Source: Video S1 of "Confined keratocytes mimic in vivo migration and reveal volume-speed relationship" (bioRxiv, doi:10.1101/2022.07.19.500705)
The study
The authors film keratocytes in the skin of wounded zebrafish larvae and the same cell type isolated in culture, with or without an artificial ceiling over them, and measure cell shape, size and speed to ask what the physical surroundings do.

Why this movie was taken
It is the in vivo part of the basic description, to be set beside a movie of an isolated cell on glass. A living, anaesthetised larva, 3 days post fertilization, expresses LifeAct-mNeonGreen (labels filamentous actin; shown in grey) mosaically, in about 5% of tailfin basal cells. The tailfin was lacerated with a glass needle about 2 min before the movie; the wound lies to the right. Spinning-disk confocal. Top: maximum-intensity Z-projection. Bottom: XZ reslice (side view) at the white line. Cells lower in Z are on the opposite side of the tailfin. One frame every 30 s, clock 0.0 to 7.0 min. Scale bar 10 µm.

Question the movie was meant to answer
What are the shape and actin distribution of labelled basal cells, from above and from the side, and how do these and cell position change over minutes after laceration?

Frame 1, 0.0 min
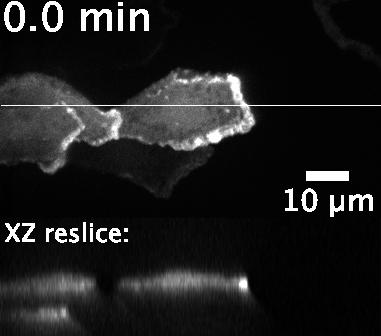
The larval tailfin is a thin fold covered on both faces by a two-layered epidermis: superficial cells outside and, beneath them, basal keratocytes resting on the basement membrane. Basal cells therefore live squeezed between a roof and a floor, with neighbours on all sides. In earlier work, laceration makes basal cells, whose F-actin was even around their junctions, pile it up on their wound-facing edges within two minutes and then crawl (PMC7721437). Osmotic shock from fresh water and a change in the skin's electrical potential both appear to act as cues (PMC7721437). In burned fins the lamellipodia and early migration need Arp2/3 (PMC11361710), probably also here. This movie asks what shape and actin layout the cells adopt in that confined space. Mosaic LifeAct makes single edges readable; the dark surroundings presumably hold unlabelled cells.

About 2 min after injury, the lead cell is already polarised in its actin. It is an angular, elongated cell roughly 30 µm long, with F-actin concentrated in a thick, lumpy band along its wound-facing edge and the forward parts of its flanks, while its rear is dim. Two labelled cells behind it also have actin-rich wound-facing edges, and the side view places one on the opposite face of the fin. In profile the lead cell is a low slab whose actin-rich front looks blunt, although axial blur exaggerates height. Whether these edges are advancing cannot be judged yet.

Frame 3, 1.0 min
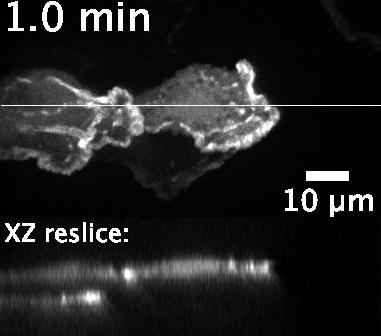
The basal cells are now clearly crawling toward the wound, so the actin-rich edges are advancing fronts. The lead cell's tip moves about 6 µm in one minute, at a similar pace in both 30 s steps, and its body follows. The front of the cell behind gains a similar distance, and the cell on the opposite face gains more, about 8–9 µm. Part of this is probably the fin itself moving: a faint, unidentified strand ahead of the cells shifts about 2 µm toward the wound, as does the outer corner of a dim labelled cell beside the lead cell, and both cell layers change height together. Relative to that strand, the lead cell still gains about 4 µm.

In the lead cell, F-actin fades from one flank, while the front corner there extends into a curled, actin-rich lobe. The other flank draws inward behind the front, where a second actin line now runs a few micrometres inside the edge. Actin assembly probably pushes the front while contraction and adhesion release let the sides and rear follow. The inner line could be a ruffle, a fold or a contractile arc. Long actin lines also appear in the follower cells, perhaps bundles or overlapping edges. In profile, the lead cell remains a low slab with a blunt front.

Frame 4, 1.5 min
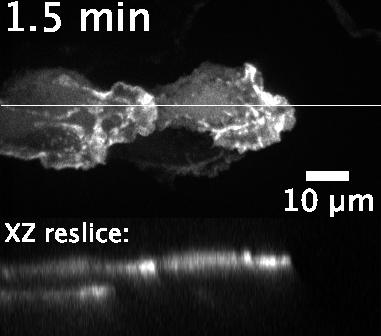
The basal cells keep advancing together, and the lead cell is now remodelling the actin in its front as it crawls. Its tip gains about 3.5 µm in 30 s, slightly faster than before, and the trailing corner of its actin-rich flank follows. Followers on both faces of the fin gain about 2–3 µm, so the response is shared across the tissue. The faint strand ahead shifts about 1 µm the same way, and both cell layers continue their joint shift in Z with their spacing kept, so a moving fin probably supplies about a third of the lead cell's gain.

The continuous actin band at the lead edge has broken into patches and short ridges, while a dimmer, thin protrusion spreads ahead of the lagging curled lobe. New lamellipodium is probably growing past older actin folds. The inner line persists and moves forward with the cell; a small peak above the slab in profile favours a fold or ruffle, near the limit of axial resolution.

The dim cell is also reshaping, drawing in its side corner and bulging a ruffled edge.

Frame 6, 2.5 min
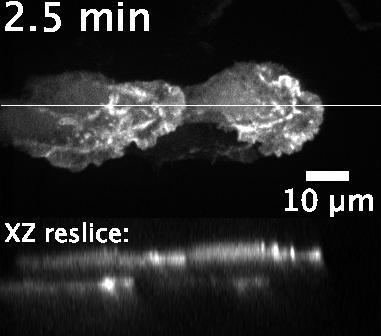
The lead keratocyte keeps its speed by moving as a whole. Its front gains about 6–7 µm in the minute while its body stays about 32 µm long, so rear retraction matches protrusion. The faint strand ahead shifts less than 2 µm meanwhile, so most of this gain is the cell's own crawling. A new, thin protrusion has filled in around the curled lobe, changing the jagged front into a rounded fan with a narrow rear.

The former actin-rich flank edge is now an internal ridge, supporting the idea of lamellipodium growing past older folds. In profile, narrow actin peaks rise along the forward part of the slab. The ridges travel forward at nearly the cell's pace; in isolated keratocytes, substrate-coupled lamellipodial actin stays almost stationary, so these are probably folds carried by the cell, perhaps buckled under confinement.

The follower keeps pace behind it. The dim cell now appears in profile on the opposite face and also advances.

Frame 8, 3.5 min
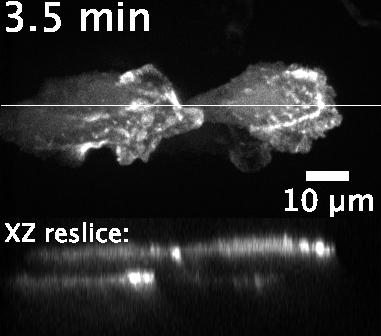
The lead keratocyte's leading edge slows while its interior keeps coming and its tail stops following. The tip gains only about 4 µm this minute, but the internal actin ridge travels about 6 µm, narrowing the lamellipodium ahead of it, and the smooth fan becomes ragged. The thin tail stays where it meets the follower, so the visible cell stretches from about 32 to 37 µm. The ridge now joins a bright corner patch into a nearly continuous arc. It may mark where the thicker cell body meets the lamellipodium, and its peaks in profile still fit a fold. Its forward motion argues against actin simply left behind on the substrate, but cannot separate buckling from contraction.

The follower on the same face trades its broad front for a straight, actin-dense oblique edge, apparently pulled in beside the lead cell's tail, and a narrow lobe that advances about 4 µm. Another follower flank has drawn into a bright concave edge, probably under tension. The dim cell on the opposite face gathers its protrusion into a rounded sideways lobe, while the follower on that face still gains about 5 µm. Migration continues on both faces, but neighbouring cells protrude and retract individually, probably steered by local crowding.

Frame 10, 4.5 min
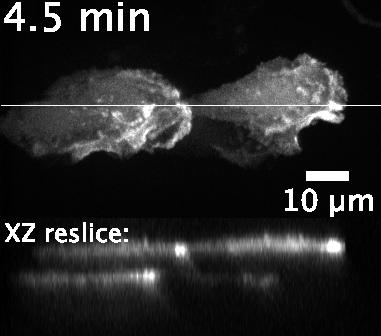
The basal keratocytes nearly stop advancing this minute while they keep remodelling their edges. The lead cell's tip gains only about 1–2 µm, almost all in the second half. On the opposite face, the follower's front in profile surges and then falls back, and the dim cell's stays put, so migration has slowed on both faces. This could be a pause or the fading of the wound signal.

In the lead cell, the lamellipodium along one flank collapses, leaving a concave, actin-dense notch close to the former ridge between the tip and a residual corner. This fits the ridge marking the boundary of the thicker body, with lamellipodial actin crumpled or contracted against it. Meanwhile the opposite front corner spreads sideways by about 3 µm, so protrusion shifts across the front, possibly beginning a turn.

The narrow lobe behind the lead cell withdraws within 30 s, so its earlier advance was transient, and a broader, actin-rimmed front replaces it. The dim cell flattens its rounded lobe into a thin, wide edge.

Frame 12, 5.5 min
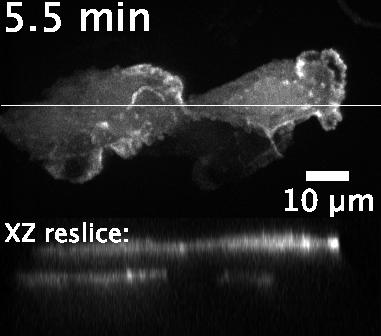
The basal keratocytes have stopped making net progress toward the wound, yet actin assembly continues in a less coordinated form. The lead cell's tip gains essentially nothing over the minute, while its blunt front breaks up into rounded lobes with thin F-actin rims, some with dim centres. Its flank corner withdraws, leaving a smooth edge and a fine actin strand, perhaps a retraction fibre or its border with the dim cell.

Protrusion is now often sideways. A follower flank pushes out a rounded, actin-rimmed lobe by about 5 µm, and the dim cell sends one sideways and rearward. The lobe behind the lead cell's tail reaches forward, then withdraws; the opposite-face follower gains only about 1.5 µm early, then stalls. A new arc matches a peak in that follower's profile, so it probably belongs to that cell.

A second minute of stalling with scattered protrusions favours a fading directional cue over a brief pause, though crowding could also redirect them. The lobes could be lamellipodia or blebs rebuilding their cortex.

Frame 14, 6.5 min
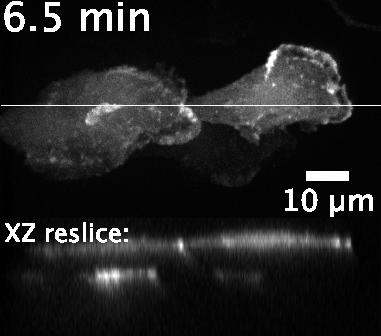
The basal keratocytes are still mostly redirecting protrusion rather than crawling. The lead cell's scattered lobes merge by 6.0 min into one broad, actin-rimmed front. It gains only 1–2 µm toward the wound, but its front corner swells sideways and its bright side edge shifts rearward by about 6–7 µm. Some of that shift may be tissue: the faint strand beyond the cells slips back roughly 2–3 µm, although the lead cell's tail stays put. The remainder supports the earlier hint of a turn, although a thin new protrusion at the tip shows that the wound-facing side has not shut down. The lobes' fusion favours lamellipodial spreading, without excluding a bleb origin.

The fine strand shortens to a stub on the lead cell, favouring a retraction fibre over a border. Protrusions elsewhere are brief: the follower's rounded cap and the dim cell's wound-facing rim each form and collapse within 30 s, while a new lobe pushes beside the lead cell's tail.

On the opposite face, the internal arc moves rearward and condenses into a thick actin band as a gap opens behind it in profile, probably a crumpled or contracting edge.

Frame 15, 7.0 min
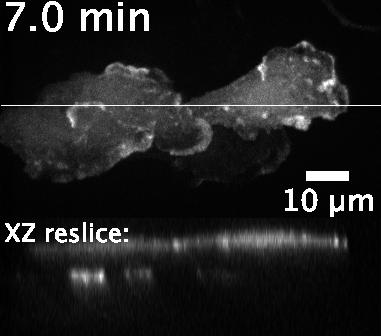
The basal keratocytes end the movie still assembling actin but without net advance, so the early directed crawl has not resumed. The lead cell's tip slips back slightly, and its broad front loses the thick actin rim: a thin, uneven edge with one small sideways cap remains. F-actin instead gathers in clumps near the tip and on the opposite flank, probably as ruffled or contracted lamellipodium. Its side edge moves another 2 µm rearward but thins, so the possible turn is not sustained.

Beside the lead cell's tail, a follower lobe spreads about 2–3 µm forward and sideways behind a smooth actin crescent, showing that local protrusion remains strong. The dim cell flattens its sideways lobe and forms a wound-facing rim again.

On the opposite face, the thick actin band opens into a thin arc about 4 µm farther rearward, which weakens the crumpling interpretation and favours an edge spreading rearward. In profile the cells remain low slabs throughout, so migration slowed without obvious rounding up. Fading guidance and crowding both remain possible.

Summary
Basal keratocytes crawl between overlying superficial cells and the basement membrane. In earlier work, osmotic and electrical changes at the wound both act as cues (PMC7721437), and Arp2/3 is needed for early migration after burns (PMC11361710). At 0.0 min, about 2 min after injury, labelled cells already carry F-actin-rich wound-facing edges. From 0.0 to 3.5 min, the lead cell's tip advances about 20 µm; a faint strand ahead of it shifts about 5 µm the same way, so roughly 15 µm is probably the cell's own crawling. Its length stays near 32 µm until 2.5 min, then its tail stops and it stretches to about 37–38 µm. Followers on both fin faces also advance. Meanwhile, the lead cell's continuous actin band breaks into patches and ridges (1.5 min), and new lamellipodium spreads beyond them before becoming ragged (3.5 min).

After 3.5 min, net advance almost stops: the tip gains only 1–2 µm by 7.0 min. Actin assembly continues as sideways lobes, short-lived rims and, on the opposite face, a rearward-spreading edge. The cells have therefore lost coordinated, directed movement rather than the ability to protrude. Fading guidance and crowding could both explain this; the movie does not separate them.

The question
The movie answers this clearly for the lead cell and partly for the others. From above, the lead cell is elongated along its direction of travel, unlike the isolated cell in the companion movie, which is a wide fan moving across its long axis at about 11 µm/min. F-actin lines the lead cell's front and forward flanks (0.0 min), then forms internal ridges (1.5–3.5 min) and lobed rims (5.5 min). From the side, it remains a low slab with a blunt, actin-rich front, without the tall rounded body and thin tapering lamellipodium of the isolated cell, though axial blur limits thickness estimates. Position changes rapidly until 3.5 min, at about 6 µm/min, then barely. Overlapping followers are harder to outline. A few cells in one fin, without an unwounded baseline, cannot establish typical behaviour.

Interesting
1. Cells on both faces slow at about the same time (3.0–4.5 min). The strand's forward shift and the joint Z shift of both layers also fade by about 3.5–4 min, so a stopping fin explains part of the slowing. A shared cue may be fading too. Confidence is moderate for the timing, low for the cause. The strand is unidentified and could itself move. Matching bath osmolarity to tissue fluid, with basement-membrane landmarks to subtract drift, would test this; comparing sodium chloride with another osmolyte would separate electrical from osmotic cues.

2. The lead cell's internal actin ridge travels forward nearly with the cell, then faster than its tip (2.5–3.5 min). It could be a fold buckled under confinement, a contractile arc, or the boundary of the thicker body. I am fairly confident of the motion, not its origin. Membrane and myosin II co-imaging, actin speckles and myosin inhibition would help.

3. Rounded lobes with thin actin rims and dim centres appear during the stall (5.5–7.0 min), many lasting under a minute. They could be undirected lamellipodia or blebs rebuilding cortex. The lead cell's lobes later fuse and spread, which moderately favours lamellipodia. Faster membrane–actin imaging should show whether membrane leads actin; Arp2/3 or myosin inhibition would test the mechanism.

